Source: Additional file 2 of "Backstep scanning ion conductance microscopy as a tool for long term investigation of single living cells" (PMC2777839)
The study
The authors use scanning ion conductance microscopy (SICM), in which a fluid-filled glass probe of about 1 µm inner diameter senses a surface without contact by a rise in electrical resistance. They scan living cultured neural cells repeatedly to record their surface shape.

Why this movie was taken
It is one of three examples of repeated scanning. It shows top views of a living, untreated cell in a mixed neural-glial culture; the first scan also includes processes most likely from a second cell outside the scan area. There is no fluorescent label: shading represents surface height, apparently brighter for higher. Single panel; axes appear to be in µm (field about 31 µm). Six scans over 202 min, about 30 min per scan, step size 500 nm lateral and 100 nm vertical. No clock is printed. The file has more distinct frames than scans, so some may be transitions between scans (not stated).

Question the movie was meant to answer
What, if anything, happens to the shape and position of the cells and their processes over hours of repeated scanning?

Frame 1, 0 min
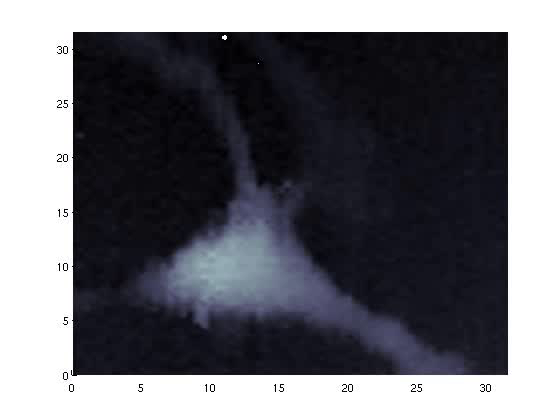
A living cell from a mixed neural-glial culture sits attached to its substrate, its form set by a balance between internal support and adhesion. In neural cells generally, the nucleus and surrounding organelles make the soma the tallest part, microtubule bundles stiffen the processes, and actin at the edges drives small protrusions that probe, attach or withdraw. Contrast here is surface height, so those internal parts are inferred.

The cell is well spread and polarised. Its soma, roughly 11–12 µm across, rises to a broad summit, probably over the nucleus, and tapers without a sharp boundary into a stout process 2–3 µm wide. A thinner, lower process leaves the soma's other flank, a very low extension leaves the end away from the stout process, and short spurs fringe the margin. The spurs may be filopodia or retraction fibres; one scan cannot tell growth from withdrawal. The faint, low band beyond the soma is probably a process or thin sheet of the second cell, and the thin process could belong to either cell. Shape alone does not settle neuron versus glia.

The spread, attached form shows no rounding or collapse at the start. It says little about blebbing, because in other cells a bleb swells in 10–30 s and retracts within 1–2 min (PMC4632591), far faster than a scan of about 30 min. Repeated scanning will test whether soma and processes hold their places or remodel over hours.

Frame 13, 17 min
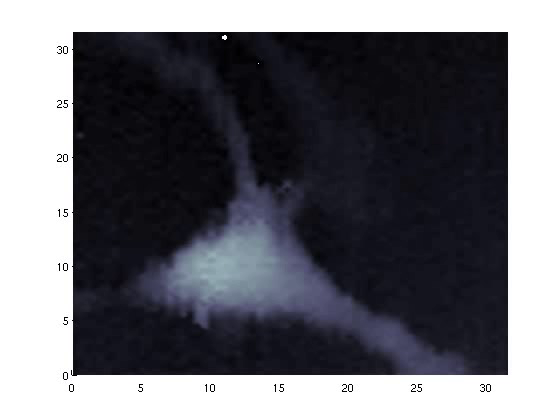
The cell shows no change over this interval: the soma's summit, the stout process, the thinner process opposite and even the small marginal spurs all keep the same outline. This is not yet evidence that the cell held still. One scan takes about 30 min, so this is almost certainly the first height map still being displayed rather than a second measurement. In living neural cells, filopodia-like spurs usually extend, bend or withdraw within minutes as actin turns over, so an exact match in every spur fits a repeated map better than a truly static margin.

Whether adhesion and the microtubule-supported processes keep the cell in place, and whether the spurs are growing or retracting, therefore remains open until the next scan gives an independent surface to compare.

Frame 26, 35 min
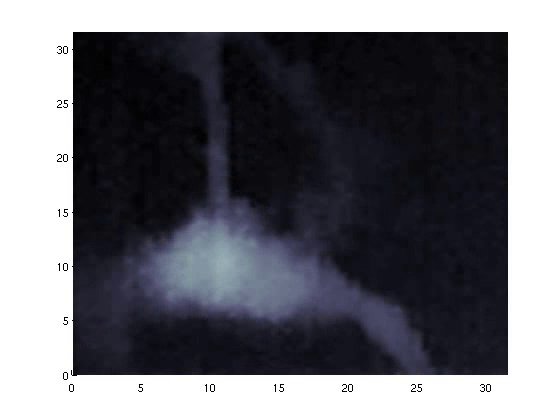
The cell is remodelling while it stays anchored, and the neighbouring band has reached it. In this second height map the soma has drawn in its tall, tapering shoulder beneath the thin process and become a broader oval, with more height toward the stout process. Its summit and lower margin have moved by less than half a micrometre, so whole-cell migration or stage drift cannot explain the change. Its outline covers slightly more area than before, so this is redistribution of the cell body around a stable base, probably by cortical tension and local changes in adhesion, rather than overall contraction.

The near end of the faint band, which previously faded out before reaching the soma, now touches its upper flank as a very low bridge. Growth of the band, a thin sheet spreading from the soma, or both could make this contact. The far part of the thin process has also swung toward the band, narrowing the gap between them near the field's edge from about 8 to 5 µm.

The thin process now meets the soma about 2 µm to one side and runs straighter, as expected if it is under tension and only loosely attached along its length. The stout process bends more sharply, suggesting uneven anchorage. The prominent marginal spurs are gone, probably withdrawn, though folding flat is possible. Movement during the slow scan may distort exact shapes, and a probe effect cannot be excluded.

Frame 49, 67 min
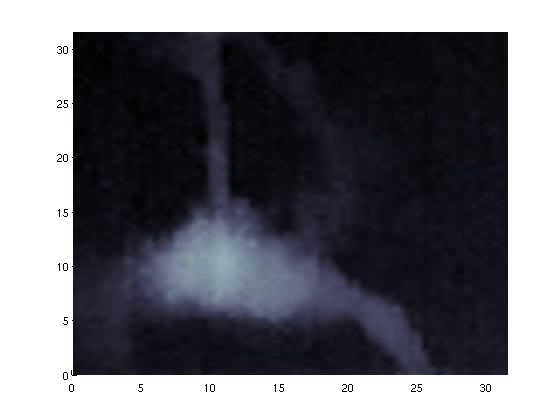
The cell shows no measurable change here. The soma's summit and ragged upper margin, the straight thin process, the bend in the stout process and even the faint neighbouring band all match the previous view. Six scans across 202 min give about 34 min each, so this is almost certainly the second height map held on display, not a fresh measurement of a motionless cell.

The remodelling seen at 35 min therefore cannot be read as a sudden contraction followed by rest. Soma reshaping and process displacement could have built up gradually between the two scans, with each part of the cell sampled at a different moment. Whether the new shape is stable, held by renewed adhesion and cytoskeletal tension, or only one stage of continuing movement remains open until the next map.

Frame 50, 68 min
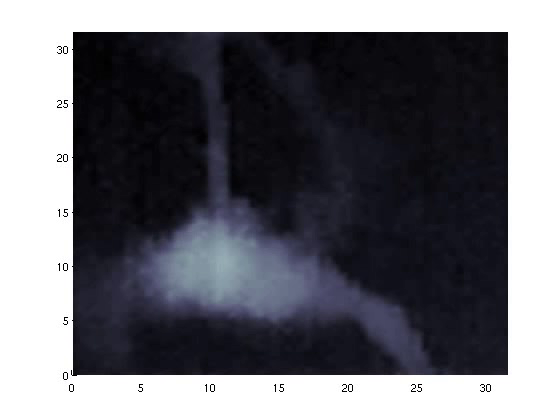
The cell shows no change: the soma, both processes and the faint neighbouring band keep the same outline and relative height. With only about a minute elapsed and roughly 30 min needed for a scan, this is still the second height map, so it adds no evidence about whether the cell has settled or is still remodelling. Any actin-driven movement of the margin during this minute would go unrecorded.

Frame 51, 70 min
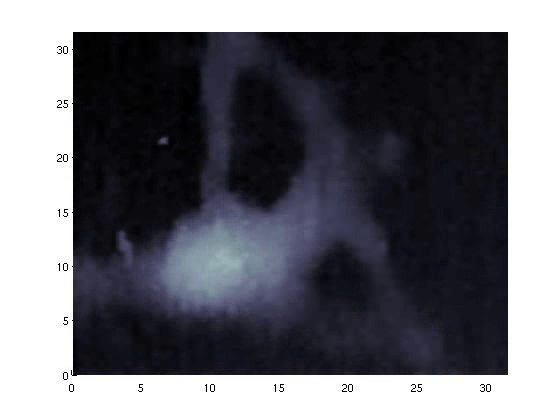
The cell has reorganised its processes around a soma that stays put. This is a new height map, so the change reflects roughly half an hour since the last scan, not two minutes. The soma's summit holds its place to within a fraction of a micrometre, but its flank toward the stout process has lost height, and the direct bridge into that process is gone, leaving a low gap. The faint contact with the neighbouring band has become a broad arm, several times higher than before. From its junction with the band, a lower strand descends toward the stout process's old course.

Probably the process base thinned or detached and swung sideways, while cytoplasm and actin-rich membrane spread along the band; retraction plus separate new outgrowth is also possible. The thin process has also gained height, and its far end now meets the far end of the band, so that soma, arm, band and thin process enclose a loop about 12 µm long and 5 µm wide. The two strands had already been drawing nearer there, which probably brought them into contact.

The low extension on the soma's opposite side is also more distinct. The band's apparent continuity with both soma and thin process weakens my assignment of it to a second cell, though height cannot distinguish fusion from contact or overlap. The persistent tall soma argues against collapse.

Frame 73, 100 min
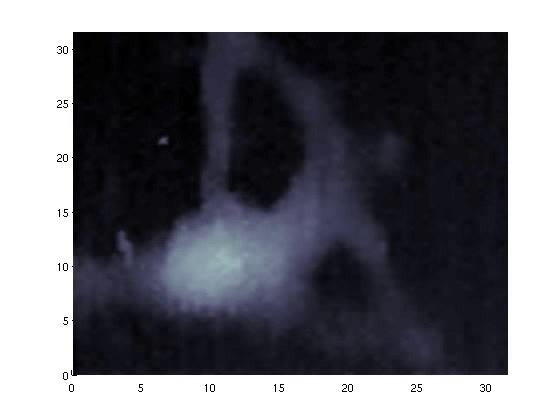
The cell shows no change over this half hour: the soma's summit, the straight thin process, the broad arm to the neighbouring band and the descending lower strand all keep the same outline and relative height. Even the fine irregularities along the soma's margin match, where a living actin cortex would be expected to shift over this time, so this is almost certainly the third height map still on display.

The match therefore does not show that the new arm has become anchored or that remodelling has stopped. If the arm is gaining adhesions and microtubule support, the next independent map should find it in place, perhaps thicker. If it was a transient spread of cytoplasm, it should thin or withdraw. The same map will test whether the gap beside the soma marks a lasting loss of the old process base.

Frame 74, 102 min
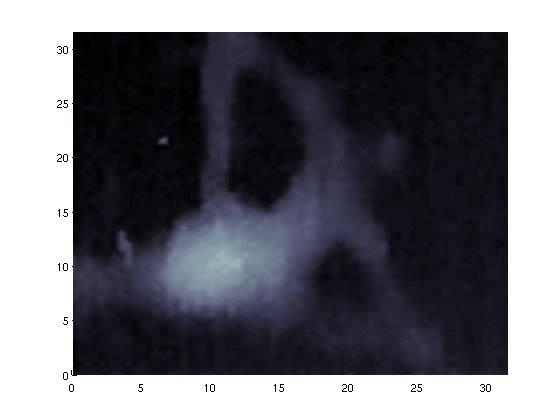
The cell shows no change: the soma's summit, the straight thin process, the broad arm to the neighbouring band and the gap beside the old process base all match the previous view. Two minutes is far shorter than one scan of about 30 min, so this is still the third height map, and any actin-driven movement of the margin in that time goes unrecorded.

The match therefore says nothing new about whether the arm is becoming anchored or the old process base is permanently lost. With three maps shown by about half of the 202 min, the next independent surface should be due now.

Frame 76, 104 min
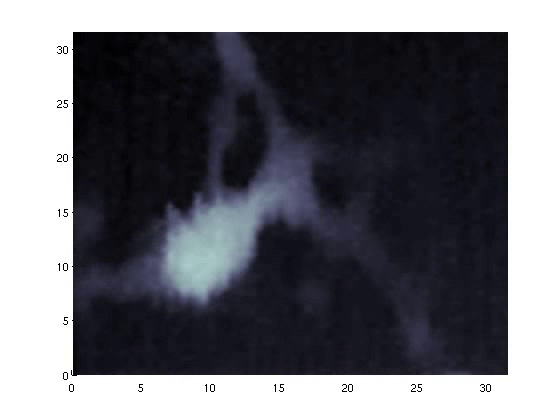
The cell body is narrowing and lining up with its new arm. In this fourth height map, roughly half an hour after the third, the soma has withdrawn its broad flank and narrowed from about 11 to 7.5 µm, while its summit has slipped about 1.5 µm away from that flank and is probably slightly higher. The gap beside the old process base has widened. The arm is now narrower but higher near the soma, so it was not a brief spread of cytoplasm, and soma and arm together form one elongated tall ridge rather than a rounded ball.

The arm's junction has moved about 3 µm toward the thin process. The loop between them has shortened from about 12 to 9 µm and lost roughly two thirds of its area, with the far ends of the two strands now joined over a longer stretch. The lower strand's far end stays put, so stage drift cannot explain the change. Actomyosin tension probably draws weakly attached membrane and processes inward between firmer anchors, displacing some cytoplasm upward and into the arm.

Spurs reappear along the soma's upper margin. They run parallel to one another instead of fanning out as filopodia or retraction fibres often do, so line-to-line scan noise at a steep edge is at least as likely as real protrusions. The retained processes argue against wholesale detachment, but the narrowing could be normal motility or early stress.

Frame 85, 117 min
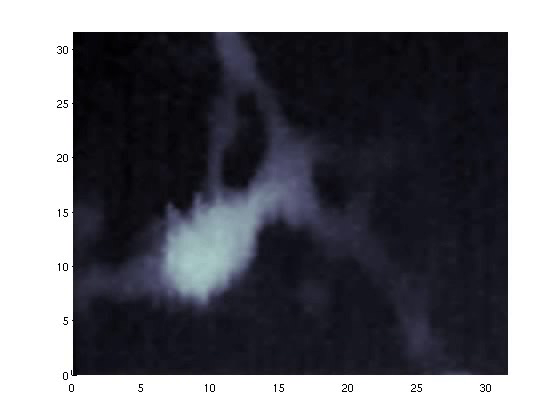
The cell shows no change: the narrowed soma, the raised arm, the thin process and the lower strand all keep the same outline and relative height, down to the individual spurs. Thirteen minutes is less than half a scan, so this is almost certainly still the fourth height map. It cannot show whether reshaping of the soma has stopped or whether the loop between arm and thin process is still closing.

The next map should separate the possibilities for the soma: rounding with thinning processes would point toward detachment or stress, whereas re-spreading or a stable arm would fit ordinary motility.

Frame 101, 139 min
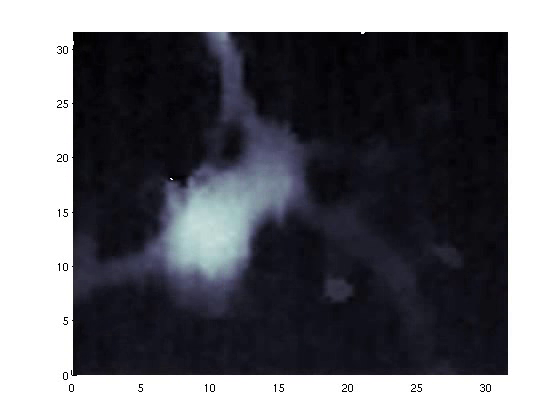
The cell body is shifting toward its new arm rather than simply rounding up. In this fifth height map the soma's summit lies about 3 µm nearer the arm and looks taller, while a low skirt remains on the side it left. The low extension on the opposite side and the middle of the lower strand move about 1 µm the same way, so a small drift is possible, but it accounts for less than half of the summit's shift. The arm has broadened and gained height near the soma, probably as actomyosin tension and cytoplasmic flow move the nucleus and surrounding contents toward it. In migrating olfactory interneurons, a stretched leading process raises membrane tension and triggers actomyosin contraction that moves the soma (PMC11790904). This cell's behaviour resembles that, but neither cell type nor nuclear movement is shown.

The loop between arm and thin process has shortened from about 9 to 3 µm, and both ends contribute: the advancing soma and arm fill one by nearly 3 µm, while the join between the strands advances about 3 µm from the other. Cultured axons zip together in this way when adhesion outweighs tension (PMC5478281), so zipping is a good candidate here. The thin side of the loop has also faded, so withdrawal of that limb may contribute.

Beyond the join, the shared process is rising toward the field's edge and now approaches the arm in height. The lower strand is fainter and probably thinning. The ragged spurs, beside an isolated spike, still look partly like scan noise.

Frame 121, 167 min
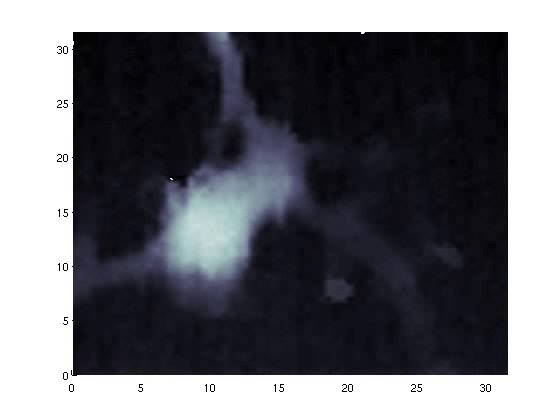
The cell shows no change over these 28 minutes: the soma's summit, the low skirt behind it, the broad arm, the small loop and the faint lower strand all match the previous view. Even the isolated spike beside the soma recurs exactly, and a one-off measurement error would not be expected to repeat in a second scan, so this is almost certainly still the fifth height map. The match is therefore no sign that the soma has stopped moving or that arm and thin process are now firmly joined.

The sixth and last map should test the directed-movement reading. If the soma is being pulled along the arm, its summit should move farther that way, the skirt should shrink and the loop should close. A summit that stays put or falls back would instead suggest that the cell body shifts to and fro between fixed anchors.

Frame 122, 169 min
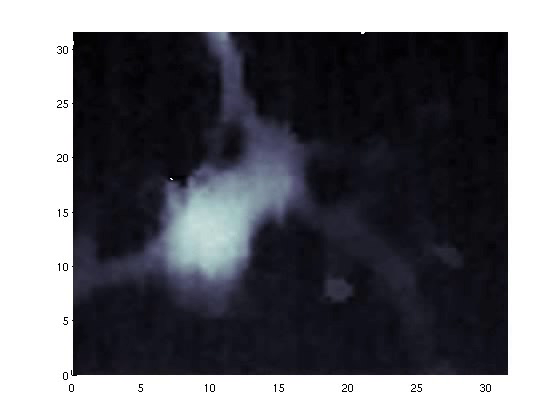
The cell shows no change: the soma's summit, the low skirt behind it, the arm, the small loop beside the thin process and the faint lower strand all keep the same outline and relative height, as does the isolated spike at the soma's edge. Two minutes is far shorter than one scan, so this is still the fifth height map, and any actin-driven movement of the margin in that time goes unrecorded.

The match therefore neither supports nor weakens the idea that the soma is being drawn along the arm. With five of six maps shown by 169 min, the last independent surface should be due now, and it alone can tell whether the summit keeps advancing and the loop closes, or whether the soma holds or falls back.

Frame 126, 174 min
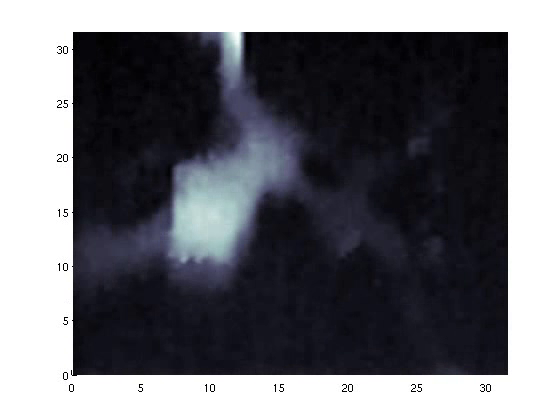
The loop between arm and thin process has closed, joining soma, arm and the far process into one continuous ridge. In this sixth map, about half an hour after the fifth, the thin side of the loop is no longer a separate strand. Drift alone cannot close it; probably the soma and arm filled it, the processes zipped together by adhesion, or the thin limb withdrew.

The soma no longer shows clear movement of its own. Its summit and rear edge lie about 1–1.5 µm farther in the arm's direction, but the low extension on its far side has moved at least as much, so stage drift could account for the whole shift. The trailing skirt is only slightly shorter. The prediction that the soma would be drawn on along the arm is therefore met for the loop but not established for the cell body.

The thin process is now as high as the soma, or higher, at the field's edge. It had already been rising there over earlier maps, which makes a single scan fault unlikely as the whole cause. Cytoplasm or a neighbouring cell body may be moving in, or tension may have lifted it off the substrate; its abrupt straight sides, like the soma's squared flank, still allow scan distortion. The lower strand is fainter, consistent with continued thinning. The retained attachments favour motile remodelling over detachment.

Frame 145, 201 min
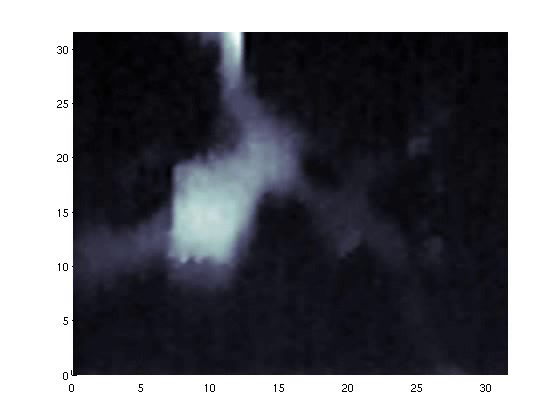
The cell shows no change over these last 27 minutes: the soma's summit, its squared flank, the arm, the high end of the thin process and even the small beads along the rear edge all match, so this is still the sixth height map. It cannot show whether the soma is still moving or whether the closed loop will hold.

Across the six maps, the cell stays attached while its soma narrows and its long axis turns from the stout process to a new arm, the old stout process loses its direct bridge, and the arm merges with the thin process. The soma ends nearly 5 µm from where it began, but the low extension moves a similar distance, so much of that may be drift. Actomyosin tension between unequal anchors, with cytoplasm moving into the arm, probably explains the change of shape best, but neither force nor flow was measured. The cell keeps its tall soma and broad connections, which argues against gross collapse over hours of scanning. Without an unscanned control cell, a subtler probe effect or culture stress remains possible.

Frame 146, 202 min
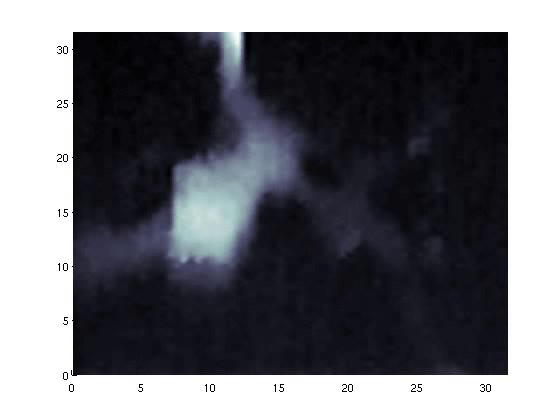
The cell shows no change in this last minute: the soma's summit, the arm merged with the thin process, the low extension on the opposite side and the faint lower strand all match. This is still the sixth height map, so it cannot show whether the soma would move further or settle around its new attachments.

The firmest evidence about the cell's condition is that it keeps a tall, attached soma with broad connections through six maps. That argues against gross collapse or detachment, and fits slow remodelling, probably through cytoskeletal tension and adhesion turnover, but it does not establish viability or exclude a subtle effect of the probe.

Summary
A living neural cell keeps its shape through a balance of cytoskeletal tension, internal support and adhesion. Only surface height is mapped here, so those forces are inferred. The movie holds six independent maps, first displayed at about 0, 35, 70, 104, 139 and 174 min.

At 0 min the cell is broad, with a stout process, a thin one and a faint band nearby. By 35 min the soma has lost its tapering shoulder and the band touches its flank. At 70 min the direct bridge to the stout process is gone, the contact has become a broad arm, and band and thin process have met at their far ends, enclosing a loop. By 104 min the soma is narrower, slightly taller and in line with the arm. At 139 min its summit lies about 3 µm nearer the arm, and by 174 min the loop has closed and the lower strand has faded. Probably unequal anchorage and actomyosin tension reshaped and redirected the cell body. Stillness between maps is repeated display, not rest.

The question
The movie answers this partly. Shape change is clear: across the six maps the soma narrows from roughly 11 to 6 µm at a fixed height and its processes are rearranged. Position is less certain. The summit ends nearly 5 µm from where it began, but the opposite low extension moves about 4 µm the same way, so drift may explain much of this. Only the step to 139 min shows the summit moving clearly farther than the extension. Drift alone cannot produce the narrowing, new arm or loop closure. The cell stays attached without gross collapse, though viability was not tested. Without an unscanned control, the movie cannot say whether scanning caused or altered these changes, and it misses events faster than about 30 min.

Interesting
1. The soma narrows and rises, yet soma and arm together end with about the same footprint, and their summed height shows no net fall. This favours redistribution into the arm over shrinkage. I am fairly confident of the narrowing, less of the height, which is uncalibrated; the squared, beaded edges in the last map suggest scan distortion. Volume from the height data, with viability dye and myosin inhibition, would test this.

2. The loop forms by 70 min at about 12 µm long, shortens to 9 and then 3 µm, and is closed in the final map, filling from the soma's end while the far join advances. Adhesive zipping, known in cultured axons (PMC5478281), could drive the far end, or the thin limb may withdraw. Closure is quite certain, mechanism and cell identity are not. Differently labelled cells, faster imaging and adhesion blocking would distinguish these.

3. The thin process rises at the field edge from map to map and is at least soma-high in the last. Incoming cytoplasm, a neighbouring soma or lifting off the substrate could explain it. The gradual rise makes one faulty scan an unlikely sole cause, though the straight sides leave distortion possible. My confidence in the cause is low; a wider rescan with membrane and nuclear labels would decide.

